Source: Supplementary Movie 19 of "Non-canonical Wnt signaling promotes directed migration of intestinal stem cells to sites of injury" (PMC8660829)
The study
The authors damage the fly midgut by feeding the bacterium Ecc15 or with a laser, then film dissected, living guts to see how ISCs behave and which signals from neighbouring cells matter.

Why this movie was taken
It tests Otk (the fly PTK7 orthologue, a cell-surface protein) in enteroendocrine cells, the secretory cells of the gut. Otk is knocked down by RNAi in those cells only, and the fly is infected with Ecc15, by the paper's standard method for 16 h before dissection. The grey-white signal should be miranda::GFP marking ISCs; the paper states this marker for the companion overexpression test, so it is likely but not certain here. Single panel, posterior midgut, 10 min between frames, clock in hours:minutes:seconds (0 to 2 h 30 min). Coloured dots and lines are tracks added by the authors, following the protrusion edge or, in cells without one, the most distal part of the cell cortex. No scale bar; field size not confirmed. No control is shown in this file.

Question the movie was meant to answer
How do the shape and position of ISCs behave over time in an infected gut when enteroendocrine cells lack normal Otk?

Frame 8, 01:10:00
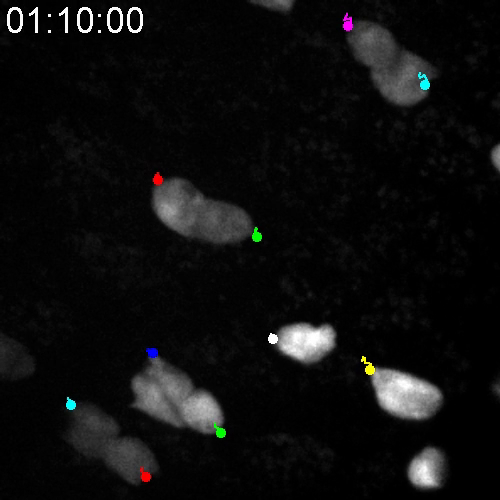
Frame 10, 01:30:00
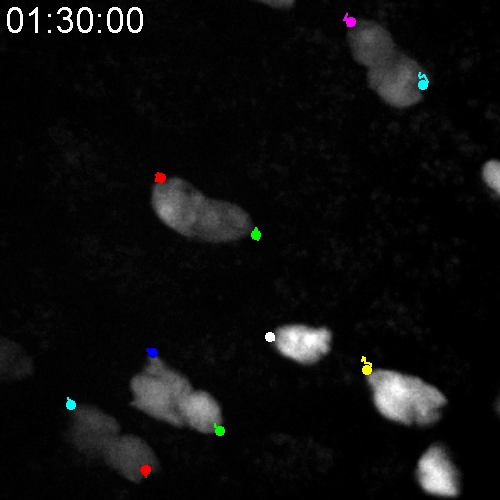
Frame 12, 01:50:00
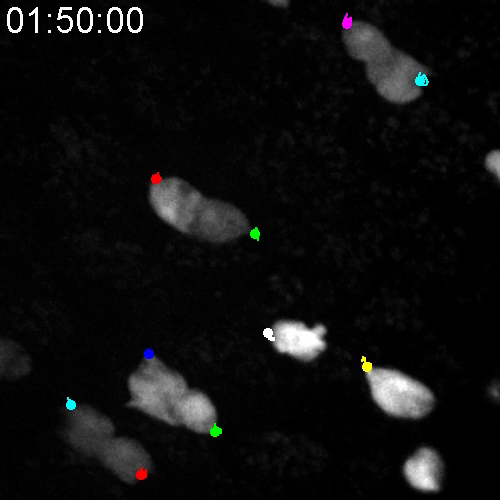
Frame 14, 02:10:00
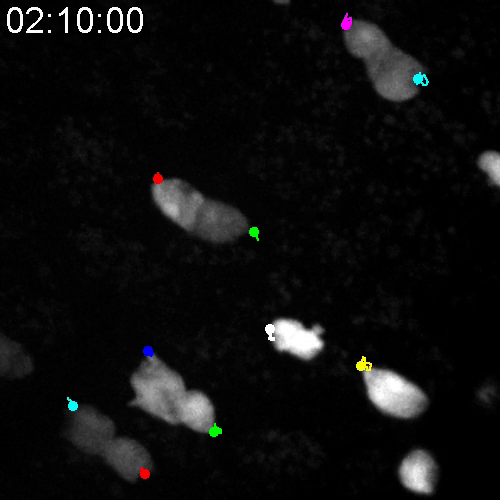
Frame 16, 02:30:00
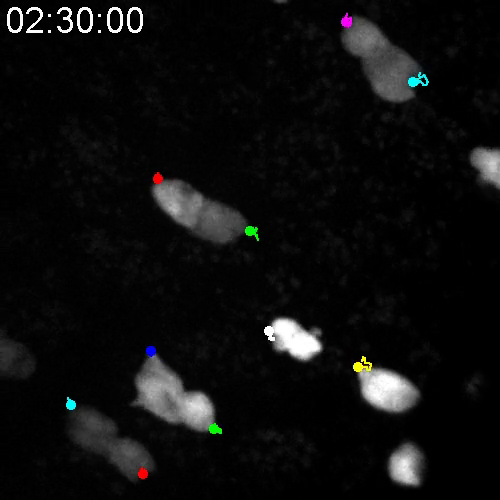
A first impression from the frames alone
The knob becomes a necked bud while the ISC body compacts and brightens. Seen: the corner knob, present from the start and flattened at 01:30, returns at 01:40. By 01:50-02:10 it is a rounded bud behind a deepening notch with a thin neck. By 02:20-02:30 it is small and dim, while the body shrinks and gets much brighter. Inference: this is the clearest cell-specific shape change in the field, because no neighbour makes a bud. It could be contractility-driven blebbing, a failed protrusion that pinches instead of extending, shedding of a cell fragment, or early cell death. If enteroendocrine Otk normally helps ISC protrusions extend, an abortive bud is one form a failed protrusion could take. One cell and no control, so confidence is low.

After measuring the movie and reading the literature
A dwindling spur on one gut stem cell
In an infected fly gut, one bright stem cell (of six tracked objects) is left with a small fading spur where a corner had been from the start, but most of its neighbours shrink as much and there is no matched control, so it says nothing yet about the gene knocked down.

First, what could not be tested. One cell, one colour, 10-min frames and no matched infected control movie cannot show whether this event depends on enteroendocrine Otk, contraction or cell death.

What is seen is a shape change in one of six tracked objects. A corner knob is already present in frame 1. The notch beside it deepens slowly, to about 0.7 µm by 01:40 and 1.1 µm at 02:00. The knob becomes more distinct until 02:00, then smaller and dimmer. Its brief flattening at 01:30 coincides with dimming of several cells and a frayed edge on the tapered cell, so it is probably gut motion. No thin neck is resolved and nothing detaches. From 01:40 to 02:30 the tip moves inward, by 0.69 µm relative to the cell's own centre and 1.3-1.7 µm relative to two neighbouring pairs. It is therefore not growing out, though part of that movement is the whole cell shifting and the references drift by about 0.5 µm.

The compaction is not special to this cell. From the middle to the end of the movie, five of six objects shrink by 8-16%, this one by 11%; five of six brighten. With a threshold scaled to brightness this cell shrinks only 6%, and not at all from start to end. Saturation reaches 41% of the body, so the brightening cannot be measured properly. In other movies shrinkage occurs in three of four tracked objects in the mock control, one of three with Otk overexpression, and none of nine in two other infected guts. This speaks against infection or Otk loss as its cause. No clear equivalent spur was seen in five other movies by eye.

My best reading is that an existing corner is left as a spur while nearby edges draw in and the cell turns (about 45%). A change of tilt or focus in an irregular cell or pair is a strong rival (about 30%), strengthened by the field-wide shrinkage. Early death (13%) and a bleb (8%) remain possible. A protrusion aborted by lack of Otk has no support here (2%).

Figure 3C prints this field and outlines the ear at 02:30, but the paper scores only protrusion and migration. Occasional blebs in fly ISCs are already reported after Syndecan loss (PMC11819509). What is left is a single minor time course. Stacks each minute with a myosin reporter and a death marker, in knockdown and control guts, would decide.

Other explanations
A. Tilt, rotation or focus change of an irregular cell or overlapping pair: about 30% (raised). For: 5 of 6 objects shrink and brighten together; body axis turns about 24 degrees in f10-16; two bright domains are visible inside the body; tissue motion frays outlines at frames 2, 5, 10; Z handling not stated in the Methods passage read. Against: the notch trend in f11-13 is cell-specific and smooth.
B. Early cell death with shrinkage and blebbing: about 13%. For: lobed, bright body. Against: shrinkage matches neighbours, no fragment detaches, GFP kept, one spur only. No death marker.
C. Contractility-driven bleb: about 8%. For: rounded outline, residue grows to f13. Against: tip does not advance; it persists at least 50 min while blebs usually last minutes or less (established knowledge). Fast blebs would be missed at 10-min sampling.
D. Abortive protrusion due to missing enteroendocrine Otk: about 2%. No extension is seen in f11-16, one cell, no control.
E. Pure display artefact: about 2%. Saturation exaggerates brightness, but the notch persists at thresholds 40, 60, 90.

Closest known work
Nearest opened: PMC11819509: Syndecan-depleted fly ISCs show cytoplasmic protrusions, occasional blebs and dynamic shape changes in ex vivo guts; apoptosis did not appear to be the primary cause. Same: ISC type, ex vivo gut, occasional rounded projections. Different: knockdown in the ISC itself, no Ecc15, no enteroendocrine Otk. PMC8660829 (source, opened): same field and outline; spur not described. What is left as new: one time course of one spur shrinking on one ISC in this genotype. Abstract or search listing only, not opened: PMC3989058, PMC9337749, PMC4683079 and PMC4632591, on blebs or PTK7 in migration. My searches found no paper on ISC buds after enteroendocrine Otk loss; they match titles and abstracts only.

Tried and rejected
Cell-specific compaction: rejected (5 of 6 objects shrink). Otk- or infection-linked compaction: not supported (mock 3 of 4; infected Movies 22 and 13 0 of 9). My earlier statement that Movies 18 and 22 repeat compaction: narrowed to one edge cell by eye in Movie 18; Movie 22's bright cluster is clipped by the frame edge and its 5 tracked objects do not shrink. My earlier statement that neighbour separation is stable: corrected, it drifts by about 0.5 µm. Outgrowing bud: not supported by tip position. Thin neck or pinching off: not resolved. The 01:30 flattening as biology: probable motion or focus. Automatic spur count: not selective, not used. Tracking in a check kept 3 of 8 objects in Movie 18, 4 of 5 in Movie 13, 1 of 3 in Movie 2, 4 of 6 in Movie 1, so those counts are partial.

